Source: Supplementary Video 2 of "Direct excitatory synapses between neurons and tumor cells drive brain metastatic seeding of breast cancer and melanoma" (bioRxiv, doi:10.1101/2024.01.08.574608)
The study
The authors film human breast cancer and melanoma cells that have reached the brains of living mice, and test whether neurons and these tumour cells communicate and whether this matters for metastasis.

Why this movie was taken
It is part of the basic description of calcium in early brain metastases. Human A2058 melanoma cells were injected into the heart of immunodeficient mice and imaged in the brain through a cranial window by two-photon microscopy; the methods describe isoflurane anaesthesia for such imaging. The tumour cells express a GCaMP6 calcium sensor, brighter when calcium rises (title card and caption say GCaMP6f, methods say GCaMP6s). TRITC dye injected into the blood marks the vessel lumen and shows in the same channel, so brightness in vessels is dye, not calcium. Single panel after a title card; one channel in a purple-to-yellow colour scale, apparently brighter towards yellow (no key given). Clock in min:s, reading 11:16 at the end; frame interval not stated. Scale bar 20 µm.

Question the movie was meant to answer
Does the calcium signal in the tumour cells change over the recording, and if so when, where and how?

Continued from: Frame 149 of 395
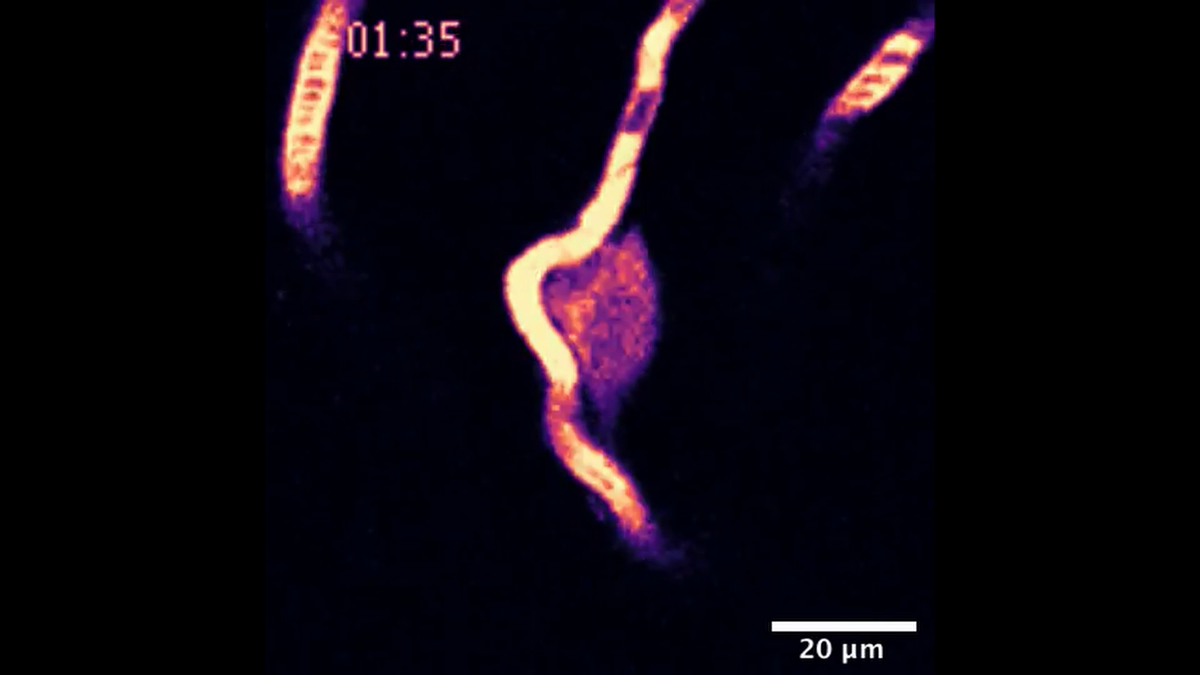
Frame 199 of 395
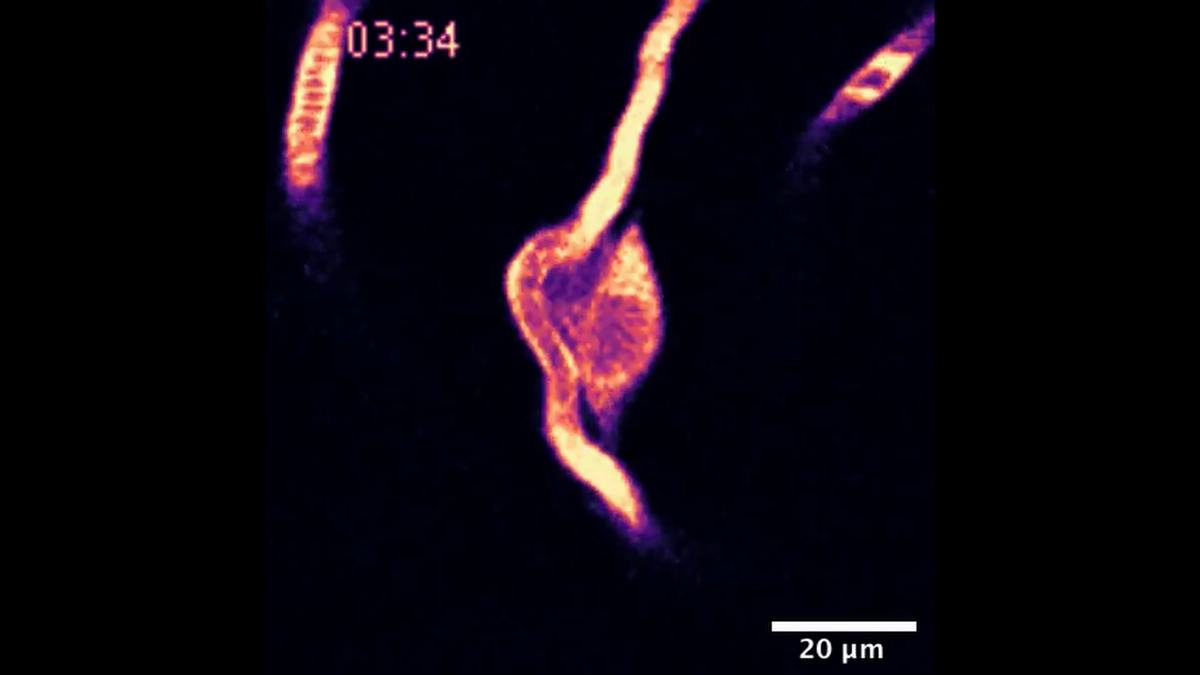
The spindle-shaped melanoma cell is active again, this time in repeated pulses that its partner does not join. Both cells are back at low GCaMP6 by about 01:50, so pumps cleared the first load within about 50 s of onset, and they stay quiet for another minute. From 02:56 the spindle cell's cytoplasm brightens gradually around its darker nucleus and peaks near 03:10, about two minutes after the first rise. It falls back partway by 03:17–03:23 without reaching rest, then climbs again to a higher level at 03:34, most strongly at the upper pole.

The capillary-side partner stays dim up to a sharp border. This supports two cells rather than two lobes, and shows that one can be active without clearly recruiting the other. Coupling, if present, is probably weak or conditional.

A second pulse on an incompletely cleared first one fits cycles of IP3-driven release and partial reuptake, though fluctuating entry or repeated outside input could do the same. Red cells fill the bend at 03:34, dimming the lumen while the cell brightens, so dye is not the source.

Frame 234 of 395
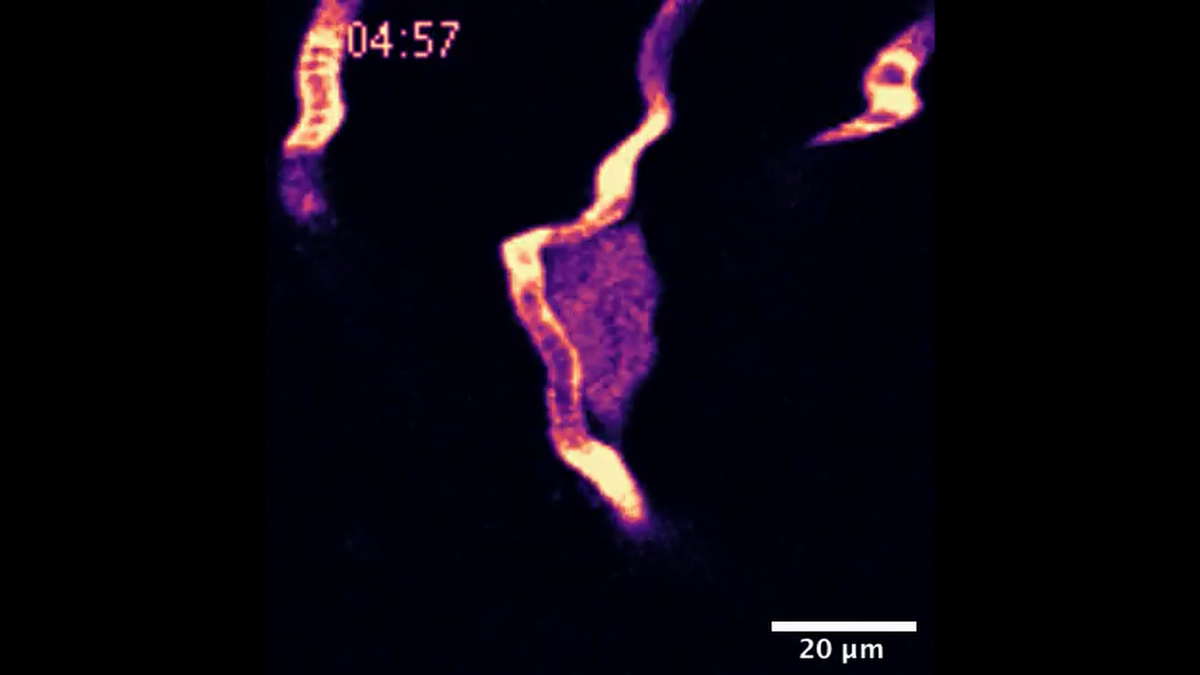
The spindle-shaped melanoma cell completes a bout of three calcium pulses and is back at rest by 04:54–04:57. GCaMP6 keeps rising after 03:34 to a peak near 03:41, with both poles bright around the darker nucleus. It falls by 03:51–03:55, still above rest, then rises to a third peak near 04:09. From there it declines over about 45 s, with the upper pole the last part to dim.

The bout lasted almost two minutes, with peaks about 30 s apart (03:10, 03:41, 04:09). GCaMP6 follows changes within about a second, so these are real cycles of calcium release or entry and partial clearance rather than one slow load. Renewed release from the endoplasmic reticulum before the pumps had finished is a likely cause; pulsed input from outside would look alike.

The capillary-side partner stays dim throughout, so the bout remained in one cell, again suggesting that any coupling is conditional.

At 04:57 all three capillaries kink at similar heights, which indicates brain motion during the scan rather than constriction. The cell was already dim before it. Red cells keep changing position in the host capillary, consistent with continued flow.

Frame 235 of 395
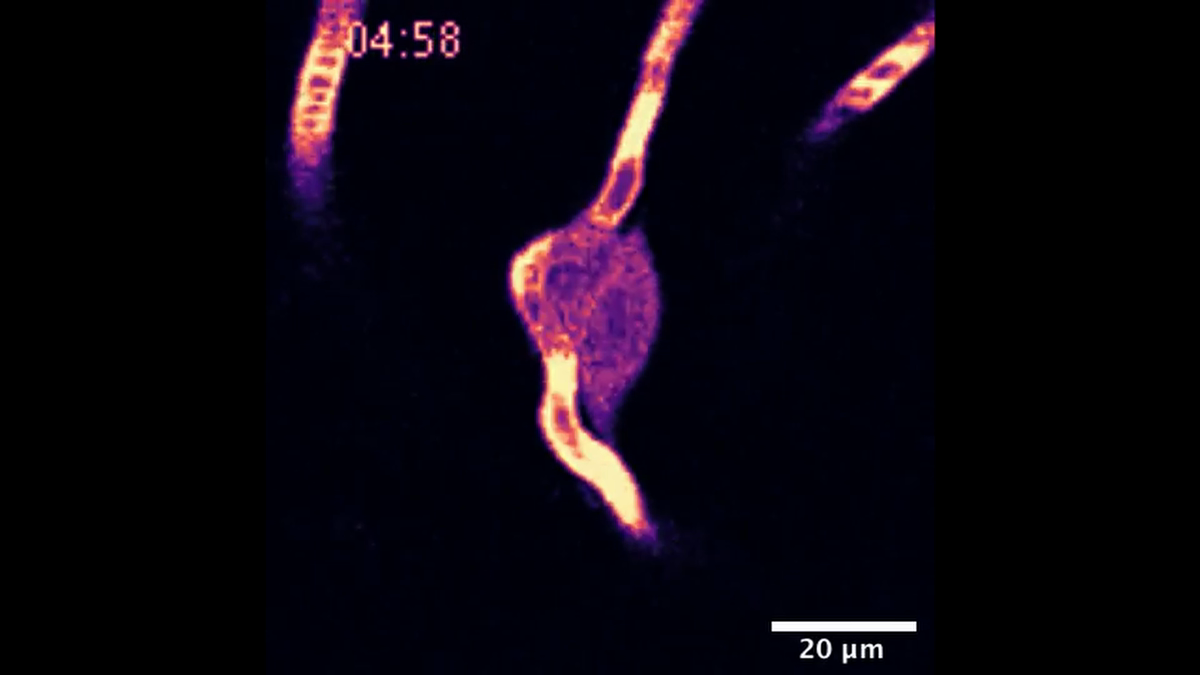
Both melanoma cells remain near rest after the spindle cell's bout of calcium pulses. By 04:58 GCaMP6 is dim in each, with no flash or spreading front. A darker oval, probably a nucleus, now shows on either side of a slightly stronger diagonal band. That band is probably cytoplasm along the cell-cell contact rather than a local calcium rise, and the two ovals add support for two cells.

All three capillaries have lost their kinks within about a second, confirming that the 04:57 distortion was brain motion.

In the bend, plasma is again reduced to an outer crescent, and dim, grainy material continuous with the partner spans the gap between the filled segments, much as at 00:58. Its return right after a motion jolt favours a change of plane over a blockage: the capillary may wrap over or under the partner and leave the focal plane, or, less simply, the partner may still lie partly within the lumen. An elongated dark gap, probably a red cell, lies just upstream or downstream of it.

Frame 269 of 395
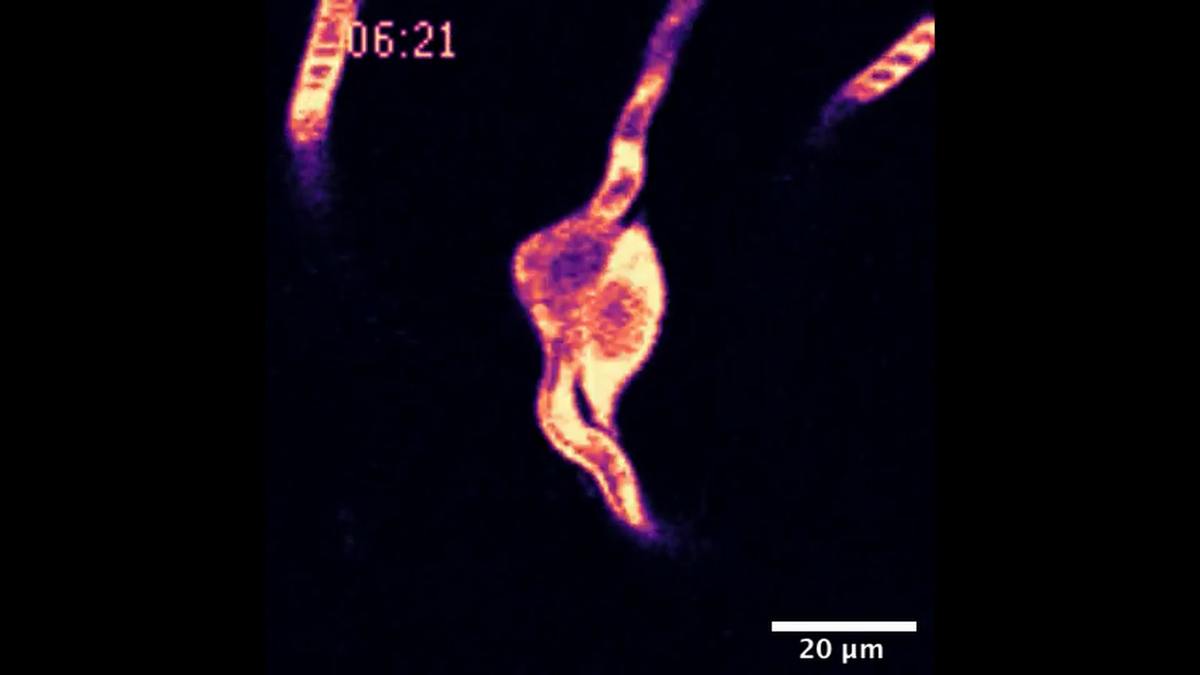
The spindle-shaped melanoma cell keeps returning to activity and fires two strong calcium rises in this stretch. After a faint gain around 05:05–05:14 and dim GCaMP6 from 05:23 to 05:39, its cytoplasm climbs from 05:42 and is bright from pole to pole around its darker nucleus at 05:49–05:50. It fades through 05:53 and is low again by about 06:01. A slight gain at 06:13 then becomes a still stronger rise by 06:18, near the display ceiling at 06:21.

The two peaks are about 30–40 s apart, like the spacing inside the earlier bout, so the cell may cycle at this pace while it is active and then pause. Leftover IP3 or partly refilled stores could pace it, but so could repeated input.

The capillary-side partner stays dark through the 05:50 rise and at 06:21 shows no clear rise around its dark nucleus. This again fits weak or conditional coupling, although the second rise is still under way.

Plasma in the bend disappears and returns repeatedly while red cells keep rearranging, so a small focus shift between capillary and overlapping partner now seems likelier than repeated blockage. Focus alone does not explain the rises, which fill one cell and stop at its border.

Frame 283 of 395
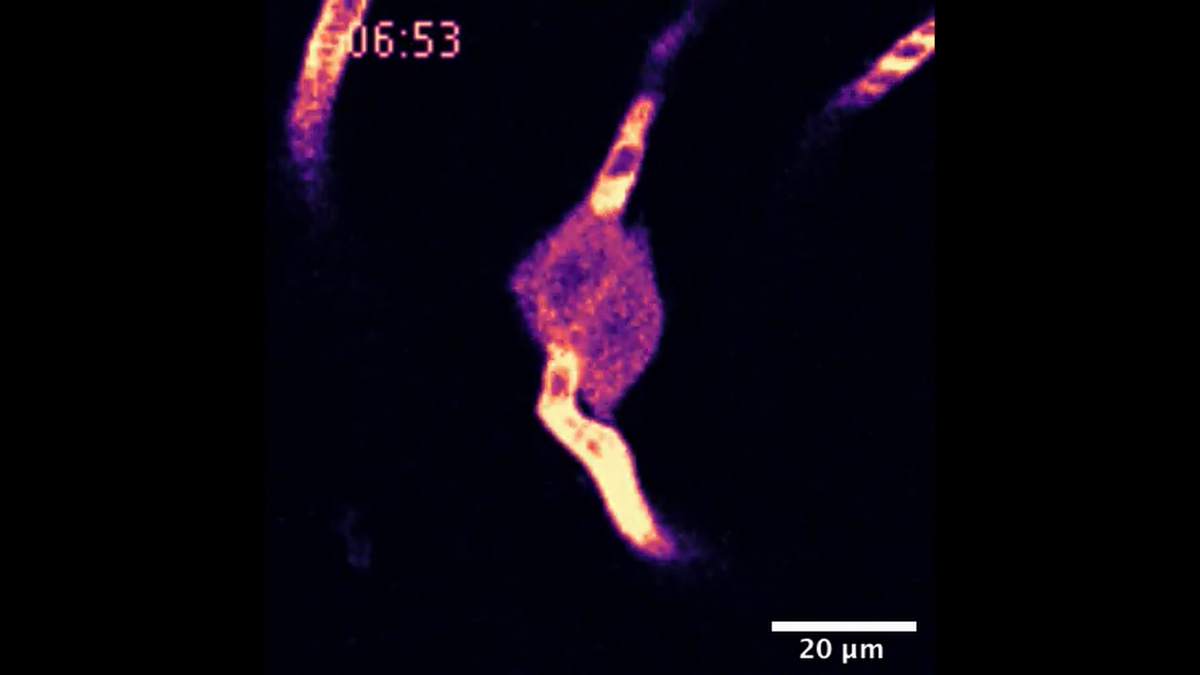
The strong rise became a two-cell event, in the same order as the first: the spindle-shaped melanoma cell leads and its capillary-side partner follows. At 06:23 the spindle cell is near the display ceiling while most of the partner is still dim, but by 06:27 the partner's cytoplasm has lit up around its darker nucleus, several seconds after the spindle cell's own steep rise by 06:18. At 06:37 that bright ring persists inside a dimmer bend, so it is GCaMP6 rather than plasma dye.

The spindle cell's two brightest rises recruited the partner within seconds; its weaker ones, including the nearly as bright one at 05:50, did not. This suggests threshold-dependent signalling, through gap junctions or released ATP, although a shared input with a similar delay would also fit.

Both cells are fading by 06:37–06:40, the spindle cell slightly ahead, and are near rest by 06:46–06:53. The spindle cell's load was therefore cleared about 30 s after its onset, as one pulse without the repeats of the earlier bout.

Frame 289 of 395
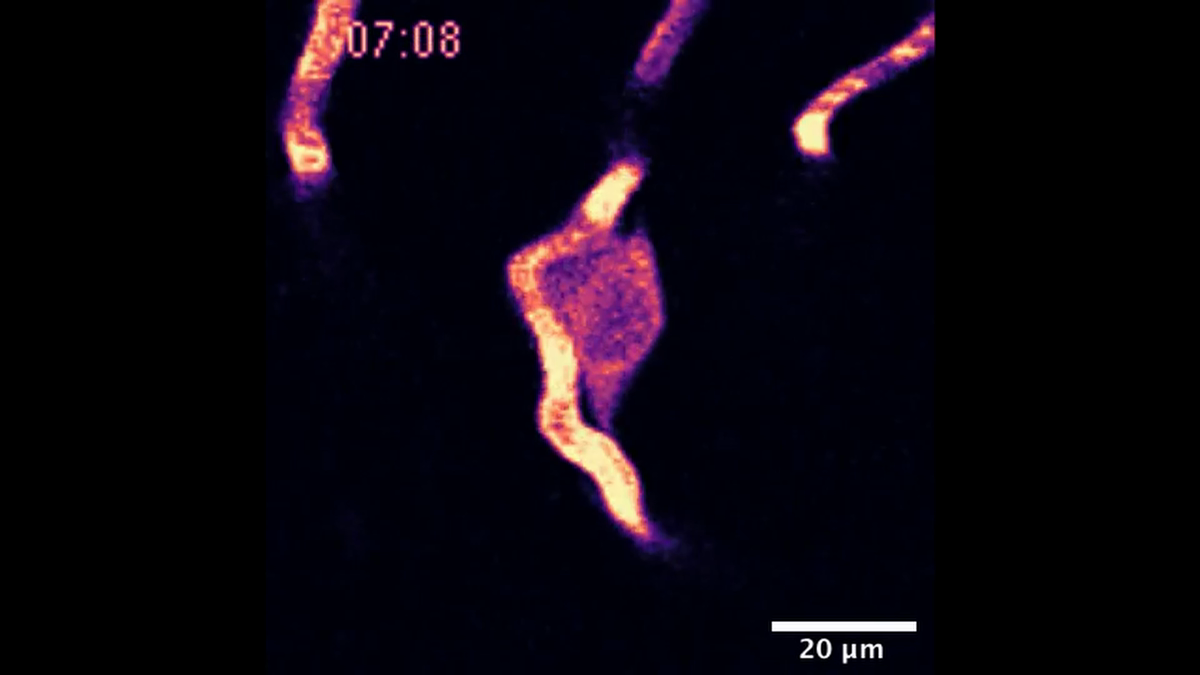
Both melanoma cells stay near rest after the second shared rise. From 06:53 to 07:08 GCaMP6 remains low in the spindle-shaped cell and its capillary-side partner, with no front or flash crossing their contact. The pumps have therefore held calcium low since about 06:49. Depleted stores or desensitised receptors could enforce such a pause, but a simple absence of input would look the same.

At 07:08 the spindle cell's edge and lower process look slightly stronger. All three capillaries change their visible lengths in that image, so a shift in focal plane may explain it, though a faint rise is also possible.

That shift shows the whole bend while less of the partner appears, whereas at 06:56 the partner spans the bend and the plasma is missing. This trade-off favours a capillary wrapping over or under the partner, and makes tumour cytoplasm inside the lumen less likely. Red cells and plasma keep rearranging along the vessel, consistent with continued flow.

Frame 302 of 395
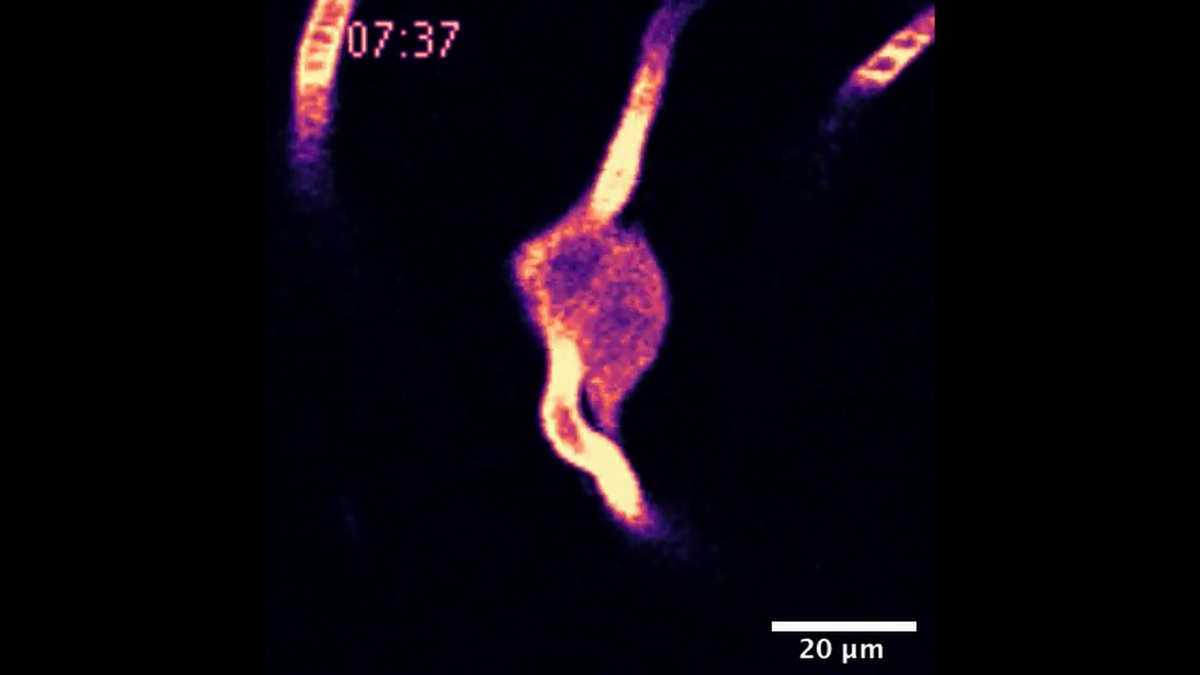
The spindle-shaped melanoma cell holds a faint, lasting calcium elevation, while its capillary-side partner stays at rest. From 07:08 to 07:37 the spindle cell's cytoplasm, at both its upper pole and its lower process, is on the whole slightly stronger than just before 07:00, still far below any of its clear rises. Its nucleus and the partner's nucleus stay dark, and no flash or front crosses the contact.

Small focus shifts continue, seen as plasma coming and going in the bend. They could account for single images, but less easily for a gain that persists through them in one cell only. I read it as a probable weak leak or trickle of release that the pumps nearly match, without excluding focus. It shows that the pause after the shared rise is not necessarily complete silence; only the strong pulses have stopped.

Blood keeps reaching the cells: elongated red cells sit in the host capillary's axis between plasma sleeves at 07:28 and 07:32, then plasma largely fills its upper arm at 07:37.

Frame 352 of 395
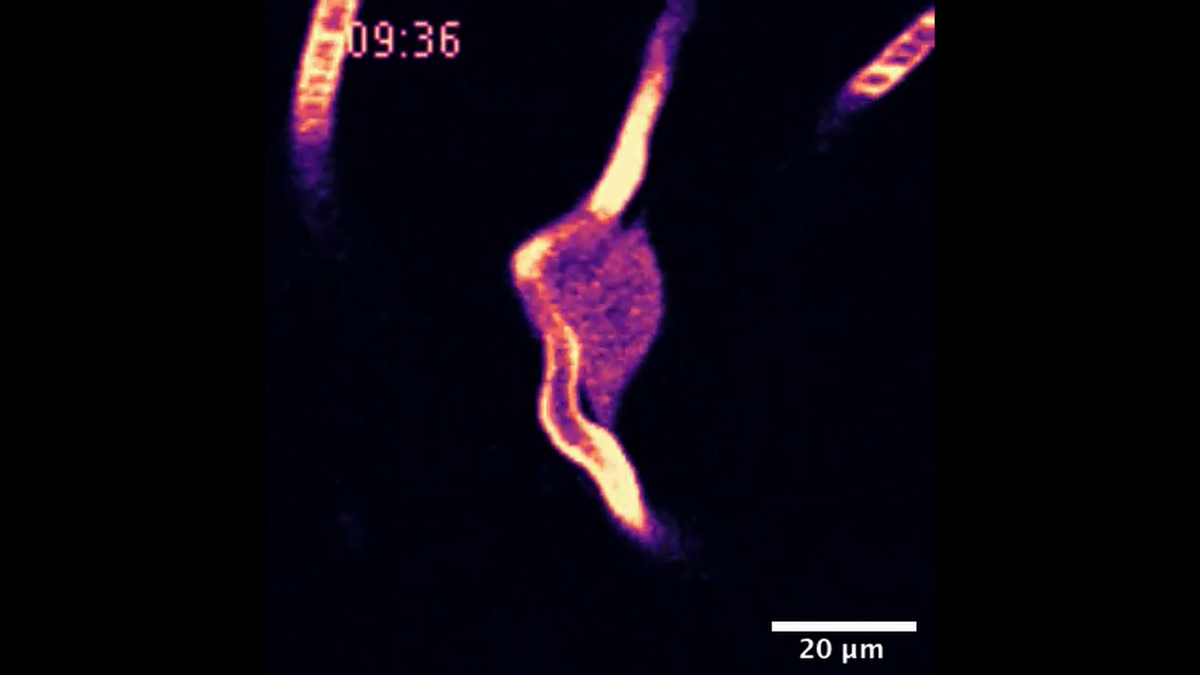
The spindle-shaped melanoma cell builds a slow calcium rise of its own, so it remains intermittently active. Its faint elevation has faded by 07:48–08:06. At 08:11 the cytoplasm steps up, holds a moderate shoulder for about 25 s around its darker nucleus, then jumps to a clear peak at 08:37–08:39 that reaches both poles and the lower process. It declines through 08:41–08:54, is near rest by about 09:00, and stays there through 09:36. The bright outer pole lies away from the plasma dye, and the plateau outlasts the changes in the bend, so neither dye nor focus explains it.

The capillary-side partner stays dark before, during and after the peak, so this rise did not recruit it. Both its slow build-up and its lower peak differ from the shared rises.

A long shoulder before the peak suggests weak release or entry that only later crosses into self-amplifying release. Intervals between rises remain irregular, from about half a minute within clusters to about two minutes between them, so a fixed clock is unlikely.

Red cells fill long stretches of the host capillary's axis at 09:17 and 09:36, while both tumour cells stay quiet.

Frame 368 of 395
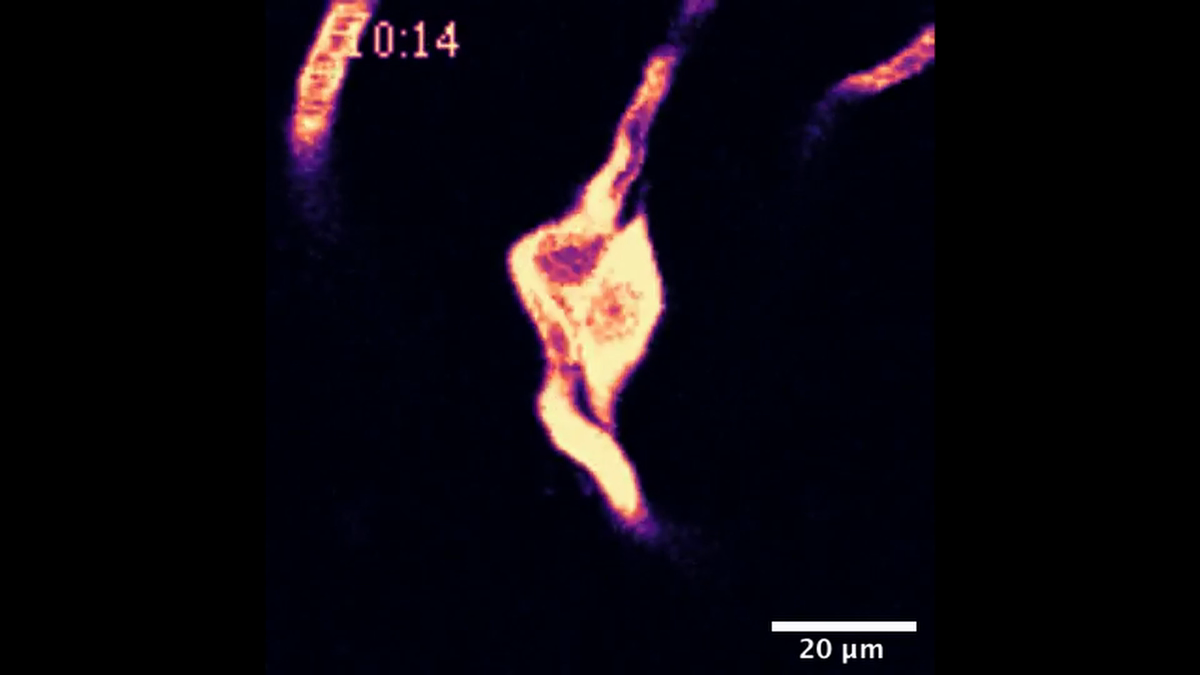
The spindle-shaped melanoma cell fires another strong calcium rise, with both its slow foot and its steep upstroke visible. GCaMP6 is low through 10:00. By 10:05–10:06 it is moderate in the cytoplasm around the darker nucleus, including the lower pole and the contact with the partner. By 10:09 the cytoplasm is close to the display ceiling, and by 10:14 the nuclear region is filling in, probably as calcium enters through nuclear pores, though cytoplasm above and below may add to it. A slow foot followed by a steep upstroke within about 3 s fits IP3-driven release that feeds on its own calcium, though channel entry could also build this way.

The capillary-side partner's cytoplasm begins to brighten from about 10:09 and is bright around its still-dark nucleus at 10:14, so recruitment has probably begun some 3–10 s behind the spindle cell, as in the earlier shared rises. Adjacent plasma dye makes its extent uncertain. The outer capillaries shift at 10:14, but focus alone cannot explain so large a rise.

This peak follows the one at 08:37 by about 100 s, another interval that fits no fixed clock.

